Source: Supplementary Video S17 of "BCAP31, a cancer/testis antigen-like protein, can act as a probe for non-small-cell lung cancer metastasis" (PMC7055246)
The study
The authors lower or raise the level of BCAP31, an endoplasmic reticulum protein, in three human lung cancer cell lines (A549, PLA-801D, GLC-82), and compare the behaviour of the living cells with that of matched controls.

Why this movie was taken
It is one of 23 recordings, one per cell line and condition. By the order in the supplement, S17 is PLN': PLA-801D cells stably transfected using lentiviral vectors, the control for the BCAP31 over-expression group (PLO, a separate movie). The cells are unlabelled and were imaged with a HoloMonitor M4 digital holographic microscope (635 nm laser). There is a single panel, a tilted 3D-style view. Grey level shows thickness, from black (0 µm) to white (12 µm), as on the vertical bar; the top bar is 0 to 200 µm. The methods state imaging every 15 min for 96 h; no clock is printed, and the time covered by this file is unsure.

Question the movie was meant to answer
How do these control cells move, and how do their area, shape and thickness behave over time?

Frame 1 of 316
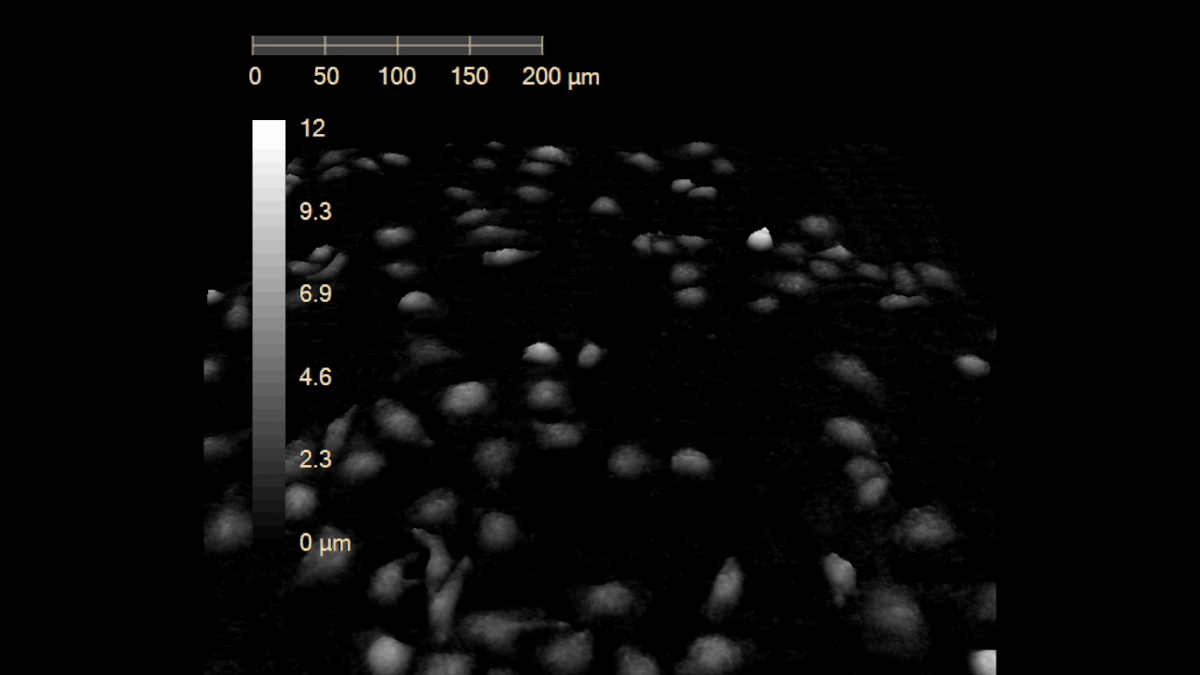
These are PLA-801D lung cancer cells carrying a control lentiviral vector, so they should show baseline behaviour against which extra BCAP31 can be judged. BCAP31 sits in the endoplasmic reticulum membrane, where other work links it to the sorting and export of membrane proteins and to apoptosis signalling; changing its level could therefore affect adhesion, movement or survival. A crawling cell normally pushes out its front by actin polymerisation, grips the substrate through integrin adhesions and pulls up its rear by myosin contraction. Thickness, derived here from the phase delay of light through each cell, reports the balance between spreading and rounding.

The population is attached but sparse: most cells stand alone or in small loose groups, with open substrate to move and divide into. Most are low domes, roughly 3–6 µm thick at the centre, where the nucleus probably lies, thinning toward margins that may be too thin to register. A minority are polarised, drawn into spindles or carrying narrow processes, as in the crossing pair among the nearer cells, which suggests a mixture of motile and resting states. A few compact cells approach the top of the thickness scale; they could be rounding for mitosis, weakly attached or dying, and one frame cannot separate these.

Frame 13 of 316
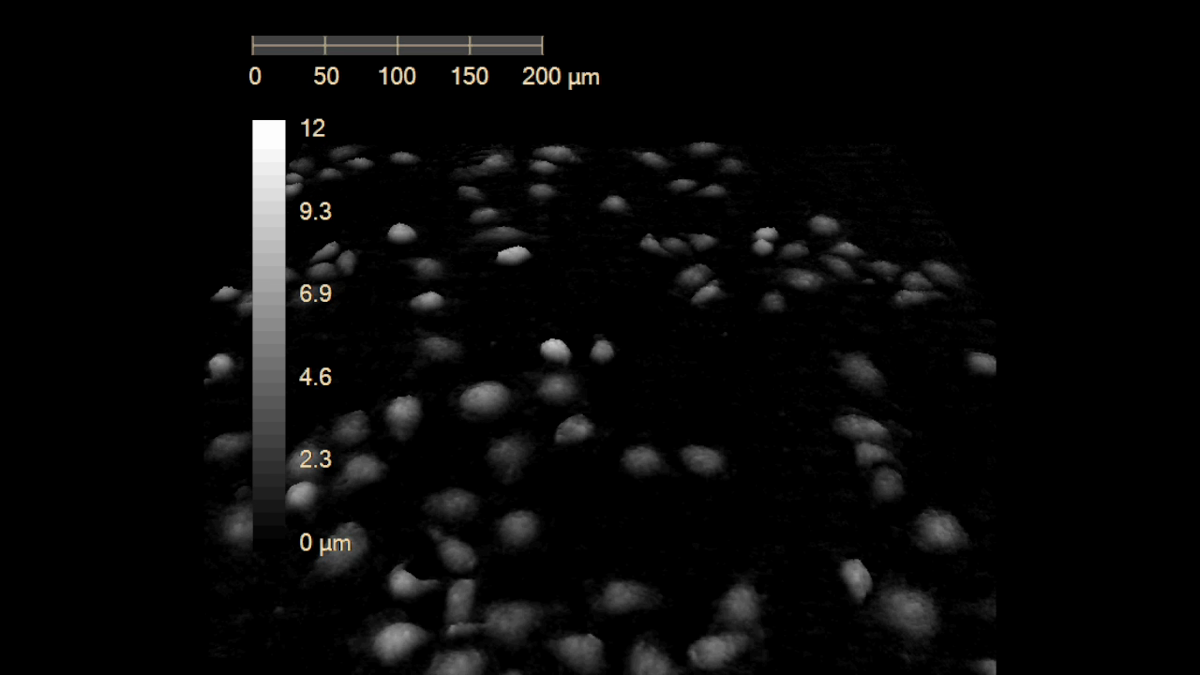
One cell has completed division, which settles part of an earlier uncertainty: the very thick, compact cell in the far right group was in mitosis. In its place sit two small cells in contact, still thicker than most neighbours but lower than their parent. Mitotic cells generally loosen their adhesions and stiffen their cortex to round up, then an actomyosin ring cleaves them; the daughters' drop in height probably reflects volume being halved and the start of respreading. Two cells in the far left-centre have become thicker and more compact, but whether they will divide is open.

Elsewhere cells remodel more than they travel. The crossing pair uncouples as one withdraws into an oval body with a thin trailing process and the other shortens. A nearby spindle also rounds, consistent with released adhesions and myosin-driven retraction. Most cells shift together in the same direction, so that shared component is probably field drift, not migration.

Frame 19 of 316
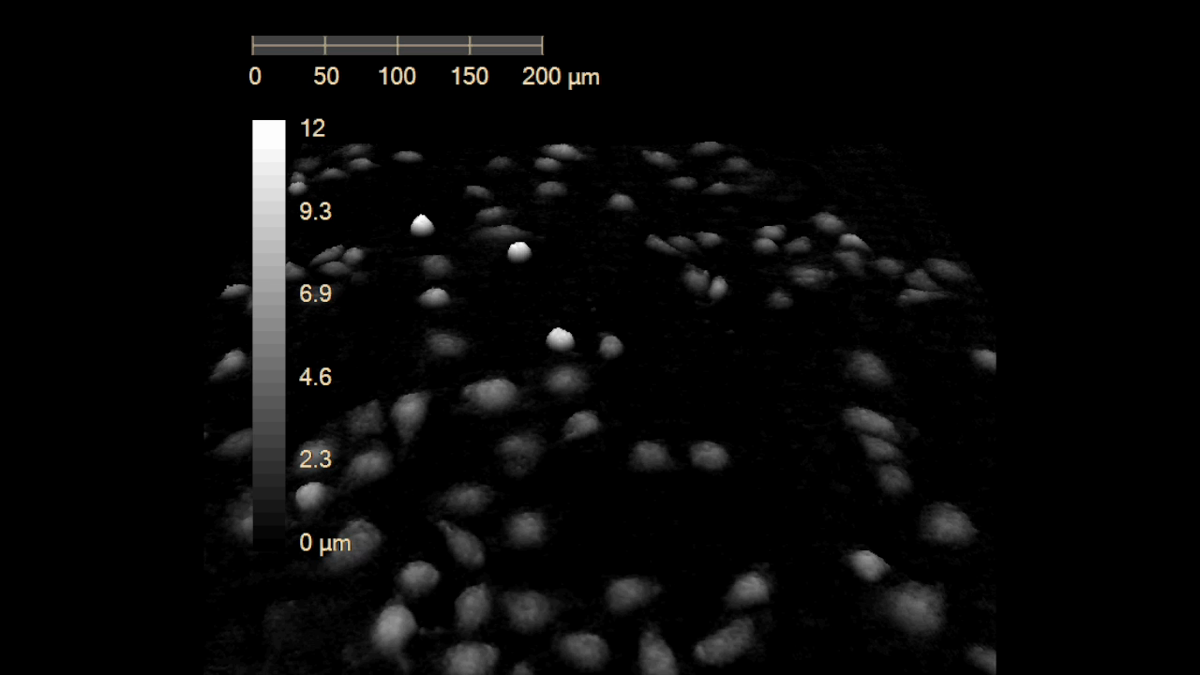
Three cells are now strongly rounded: the two flagged in the far left-centre and one nearer the middle of the field. Each has narrowed its footprint and risen toward the top of the thickness scale, so material is being drawn from a spread base into a near-sphere. Entry into mitosis is the likeliest cause, with adhesions released while cortical tension and internal pressure rise. None shows a cleavage furrow yet, so detachment or death remains possible; a condensing dying cell would also look thicker because of its higher refractive index.

The earlier daughters have flattened to about their neighbours' height and begun to separate, which supports a successful division followed by renewed adhesion and spreading.

Among the nearest cells, one has lost its side process and become a smooth oval, while the thick cell beside it now carries a narrow tail. Protrusion and retraction thus continue with little net travel beyond the shared drift.

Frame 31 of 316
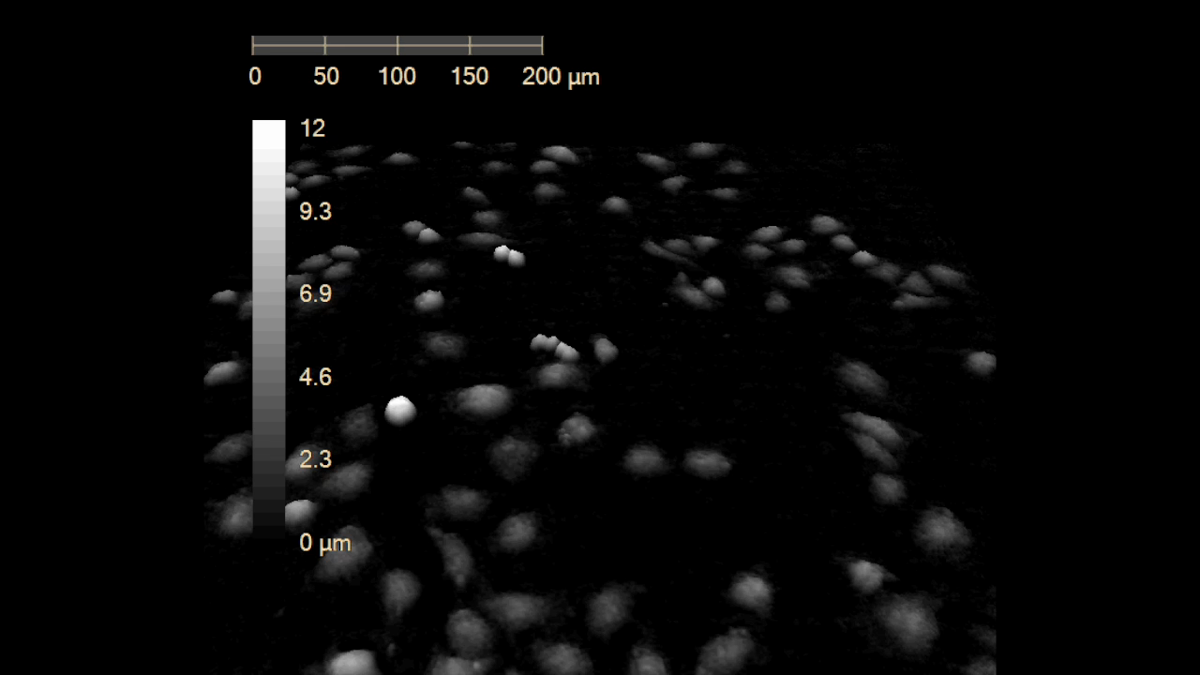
All three strongly rounded cells have now cleaved, so their rounding was mitotic rather than death or detachment. The farthest divided first, and its touching daughters have already lost much of their height. The second pair, which formed later, remains thicker, consistent with daughters flattening as they rebuild adhesions after cytokinesis. The cell nearer mid-field has become a row of about three lobes. This could be a tripolar division, which is known in cancer cells with extra centrosomes, or two daughters with one blebbing as the actomyosin ring closes; separate respreading bodies would decide.

Another cell, left of centre, probably enters mitosis: it first pulls in its tail to become a thicker oval, then rounds to a sphere near the top of the scale. That order fits adhesion loss followed by cortical tension.

Meanwhile a formerly oval cell near the front extends a tail and a spindle neighbour lengthens, so interphase cells continue reshaping while others divide.

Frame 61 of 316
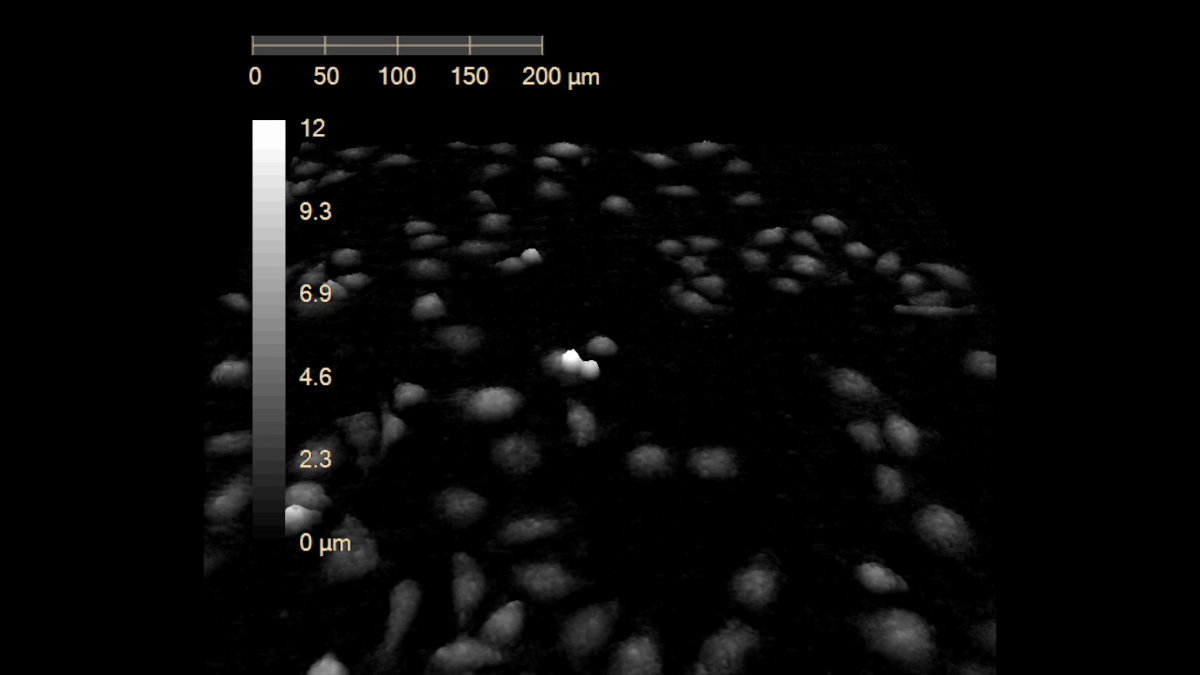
Cytokinesis and respreading now run at different paces in different families. The sphere left of centre splits into two daughters, confirming mitosis; they part, lose height and become angular, and one sends out a thin process beside a neighbour, so adhesion and protrusion return quickly.

The mid-field lobes resolve into two rounded bodies, so the tripolar division I raised now looks unlikely; transient blebbing during cytokinesis fits better. Although these daughters formed earlier, they stay compact and shift against, apparently onto, a flat neighbour. That cell probably denies them substrate to grip, but damage after division is also possible. Their rise toward the top of the scale may be partly optical, since phase delays add where cells overlap.

In the far pair, one sister flattens while the other lags. On the right, an elongated cell thickens, then relaxes without dividing, so contraction alone does not signal mitosis. Several foreground cells elongate with little net travel.

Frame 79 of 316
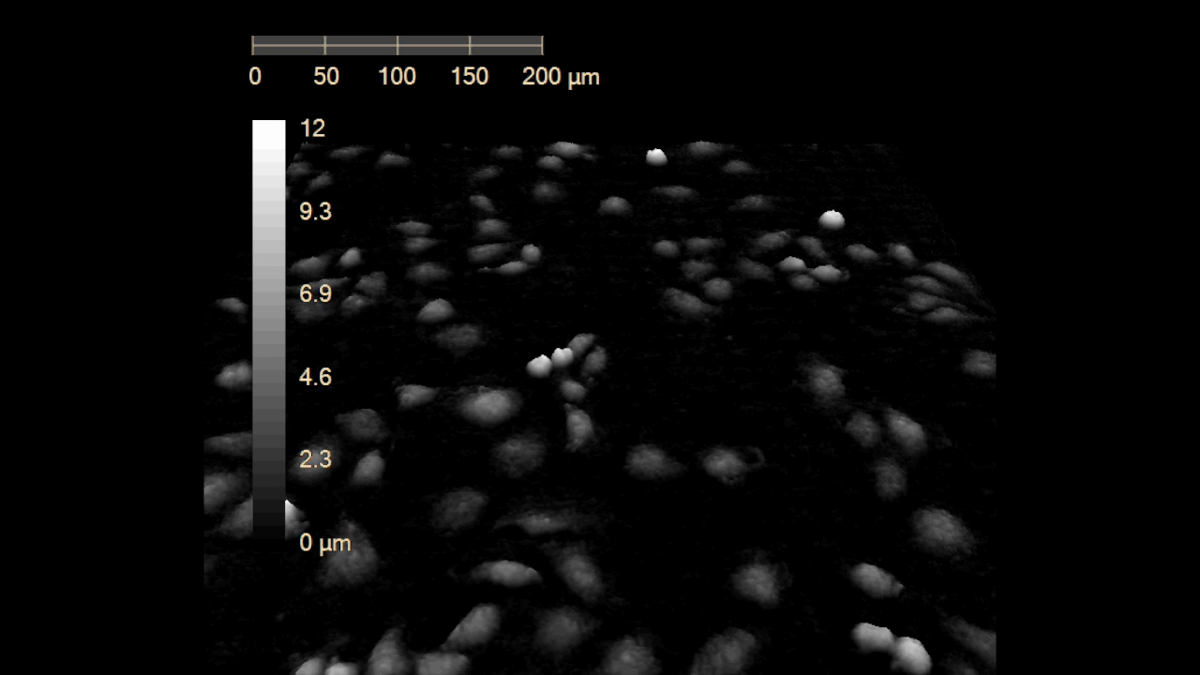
Proliferation now dominates the behaviour: several cells pass through mitosis close together. The flat neighbour beside the mid-field sisters contracts into a sphere and cleaves into two thick daughters. As it draws in, the sisters lose height and spread into elongated cells, so damage now looks unlikely; their delay fits restricted access to substrate, though slow respreading alone could explain it.

A large, well-spread foreground cell rounds abruptly and divides, showing that a broad adhesive base can be given up quickly, probably through adhesion disassembly and rising cortical tension. In the far right cluster, another cell rounds and splits early, and its daughters are already flattening. Two distant cells are now rounded without a clear furrow, so they are probably mitotic, but unproven.

One left-centre daughter draws out its body, breaks away from its neighbour and shortens into an oval farther off. This extension followed by rear retraction gives real net displacement, unlike most earlier reshaping in place.

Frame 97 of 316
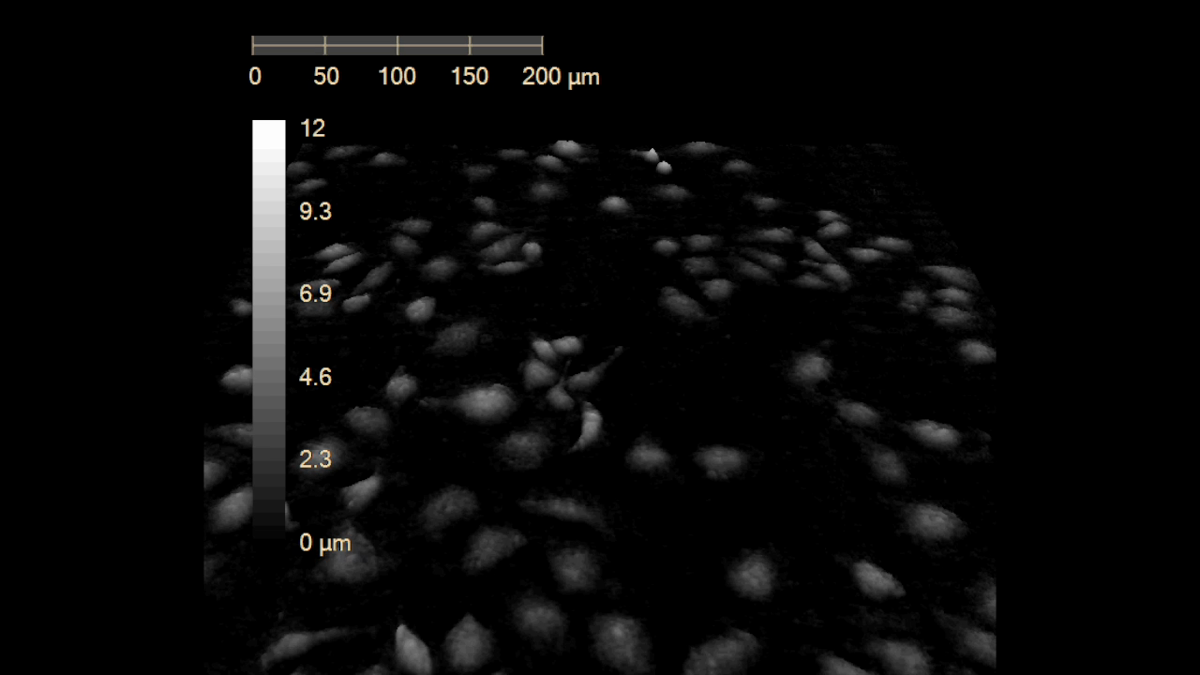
The burst of division gives way to respreading. Both distant rounded cells cleave, confirming that they were in mitosis. The right-hand pair soon flattens, while the farthest daughters separate but stay small and thick, so they have yet to rebuild a broad adhesive base. No other visible cell is now fully rounded. The large foreground cell's daughters also part and lose height, one staying spherical longer than its sister. Sisters therefore need not spread in step, perhaps because of differences in local contact or adhesion.

In the mid-field cluster, the two newest daughters move closer to their neighbours and flatten, the more rounded one last. An adjacent elongated cell sends a narrow process into open substrate, and the cell below becomes a thicker crescent with a tapered end. This probably combines actin-driven protrusion with myosin-driven retraction. Whether the process leads migration or is a trailing tail remains open, since its cell body has moved little from the group.

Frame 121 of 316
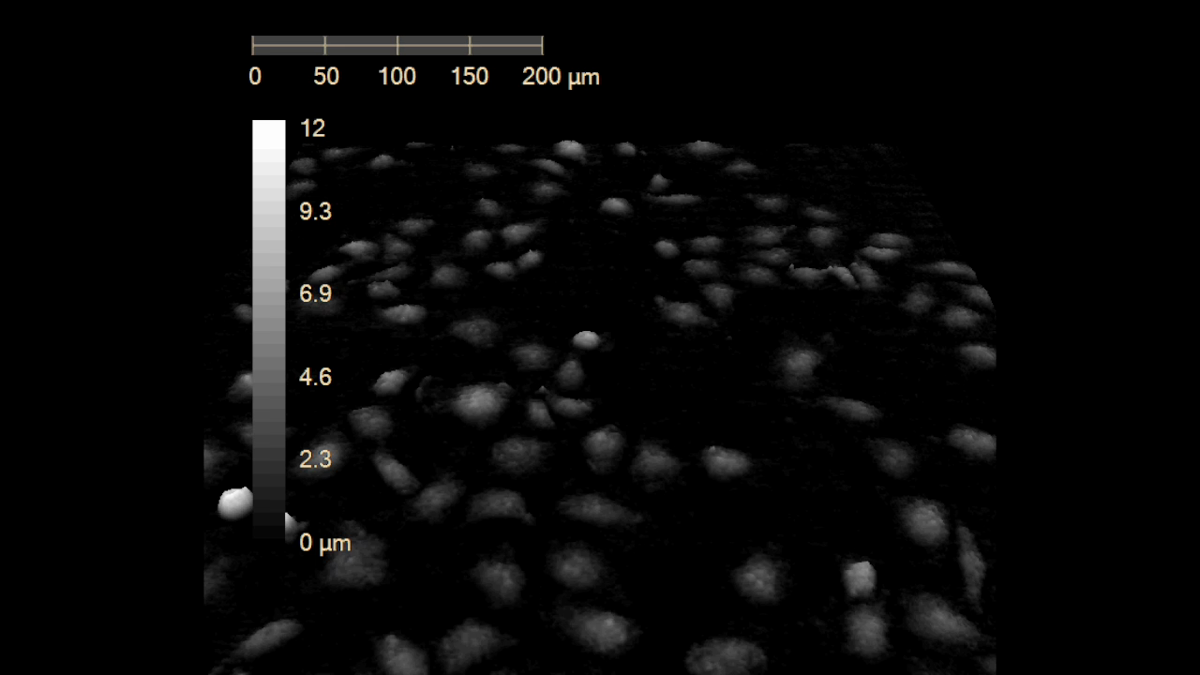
The mid-field cluster is dispersing as its cells finish respreading. The process that reached into open substrate has been withdrawn and its cell has shortened, so it neither led a migration nor persisted as an anchor. The thick crescent below relaxes into a lower, broader dome, which suggests its contraction was reversible, and gaps open as neighbours part. The farthest daughters, slow to spread before, have now separated and lost height, so their delay was temporary.

New rounding begins elsewhere. A cell at the far left edge becomes nearly spherical and approaches the top of the scale late in the interval, and an oval cell in the right foreground turns compact and thick. Both probably enter mitosis, though neither shows a clear furrow. The cluster's outermost cell also becomes small and thick; if it is a recent daughter, weakened adhesion is likelier than another division.

Left of centre, an elongated cell bends, shortens, then extends along a new axis toward a neighbour, probably by rebuilding its actin front in a new direction.

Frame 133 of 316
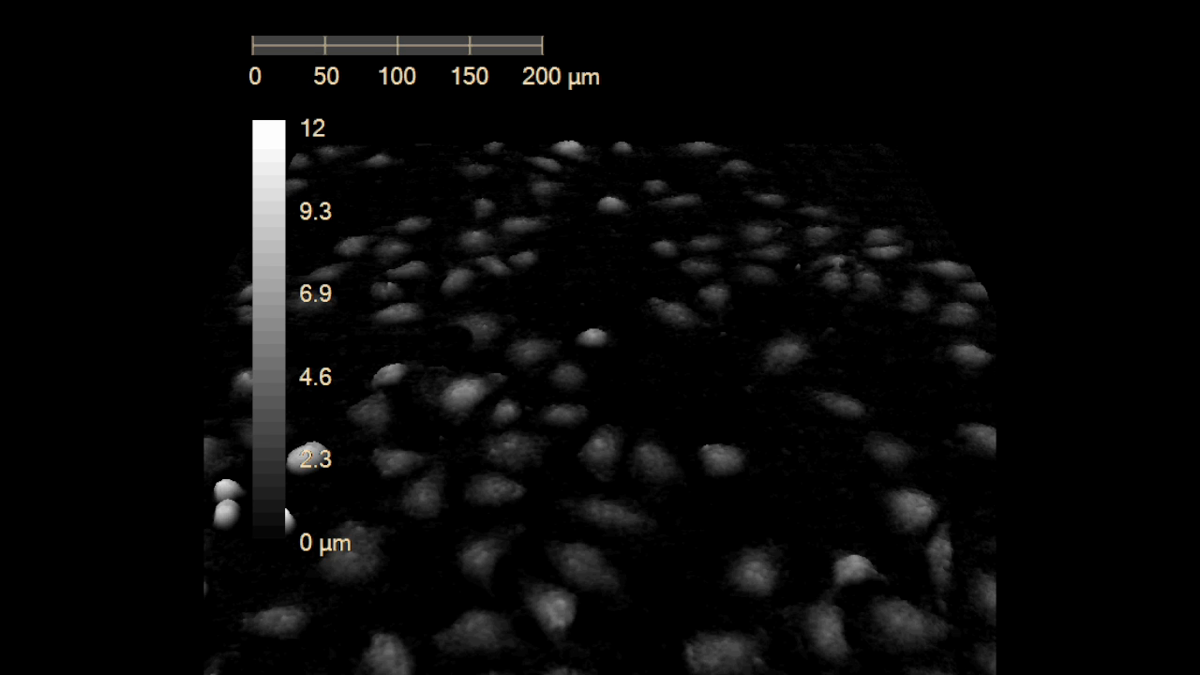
Mitosis continues at the left edge, while another suspected mitosis turns out to be reversible contraction. The far-left sphere cleaves early into two touching daughters, confirming division; both remain tall and rounded, so they have not yet rebuilt spread adhesions. A neighbour of theirs rounds abruptly late in the interval and probably enters mitosis, though no furrow is visible.

The right-foreground cell I thought was entering mitosis instead lowers and extends a curved process without dividing, so temporary myosin-driven contraction now fits better. The small, thick cell at the edge of the mid-field cluster also stays undivided.

Left of centre, the elongated cell abandons its extension toward its neighbour, becomes compact, then stretches along a new axis, suggesting unstable polarity. A front cell narrows, thickens and tapers while moving beyond the shared drift, consistent with rear retraction during migration. Beside the large mid-field cell, a thin, curved-edged sheet changes outline; it is probably a ruffling lamella, although a very flat neighbour is possible.

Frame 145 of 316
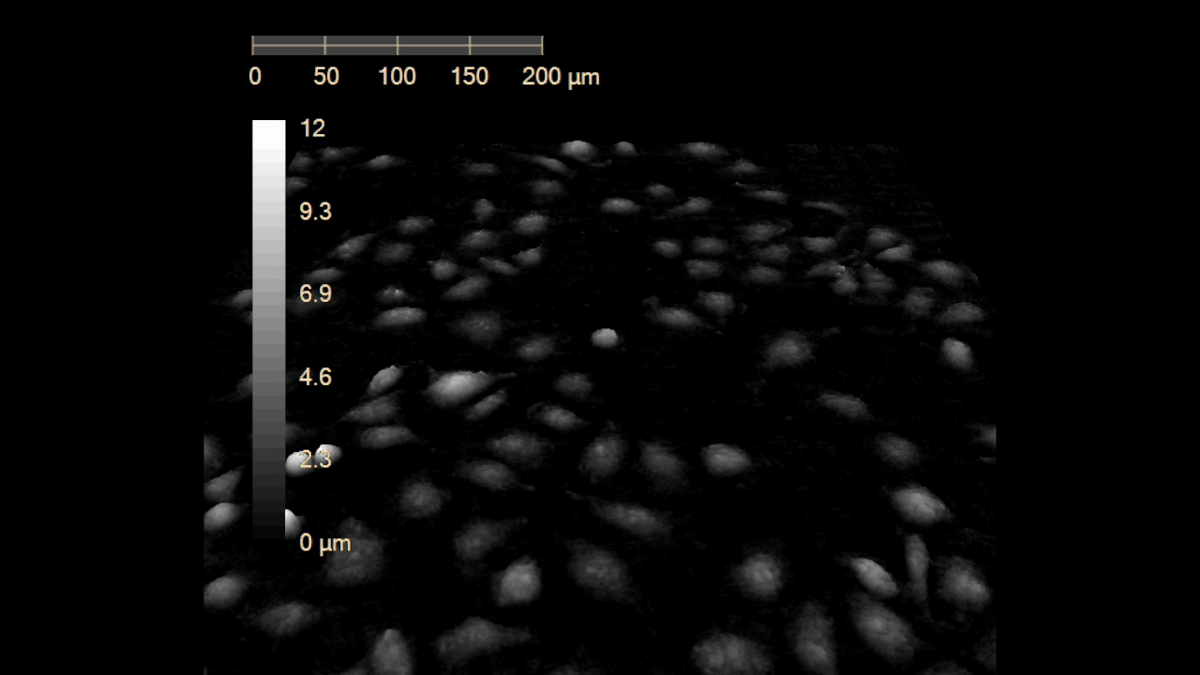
Division continues at the left edge while interphase cells nearby keep reshaping. The neighbour that rounded late in the last interval stays spherical for most of this one, then appears as two thick, touching daughters, confirming mitosis. The earlier pair beside it, tall until shortly before, has separated and lowered, probably as integrin adhesions re-form and cortical tension falls.

The large mid-field cell loses the thin sheet beside it, then becomes thicker and drawn out, with tapered ends. That sequence favours the sheet having been its lamella, withdrawn as the cell polarised, over a very flat neighbour. A small adjacent cell lengthens into a spindle.

The front cell moves away from its tapered end and becomes compact once the tail is drawn in, supporting rear retraction during real migration. The right-foreground cell replaces its curved process with a smooth oval, still undivided. The small, thick cell at the cluster's edge becomes rounder without cleaving; late mitosis or persistent weak adhesion both remain possible.

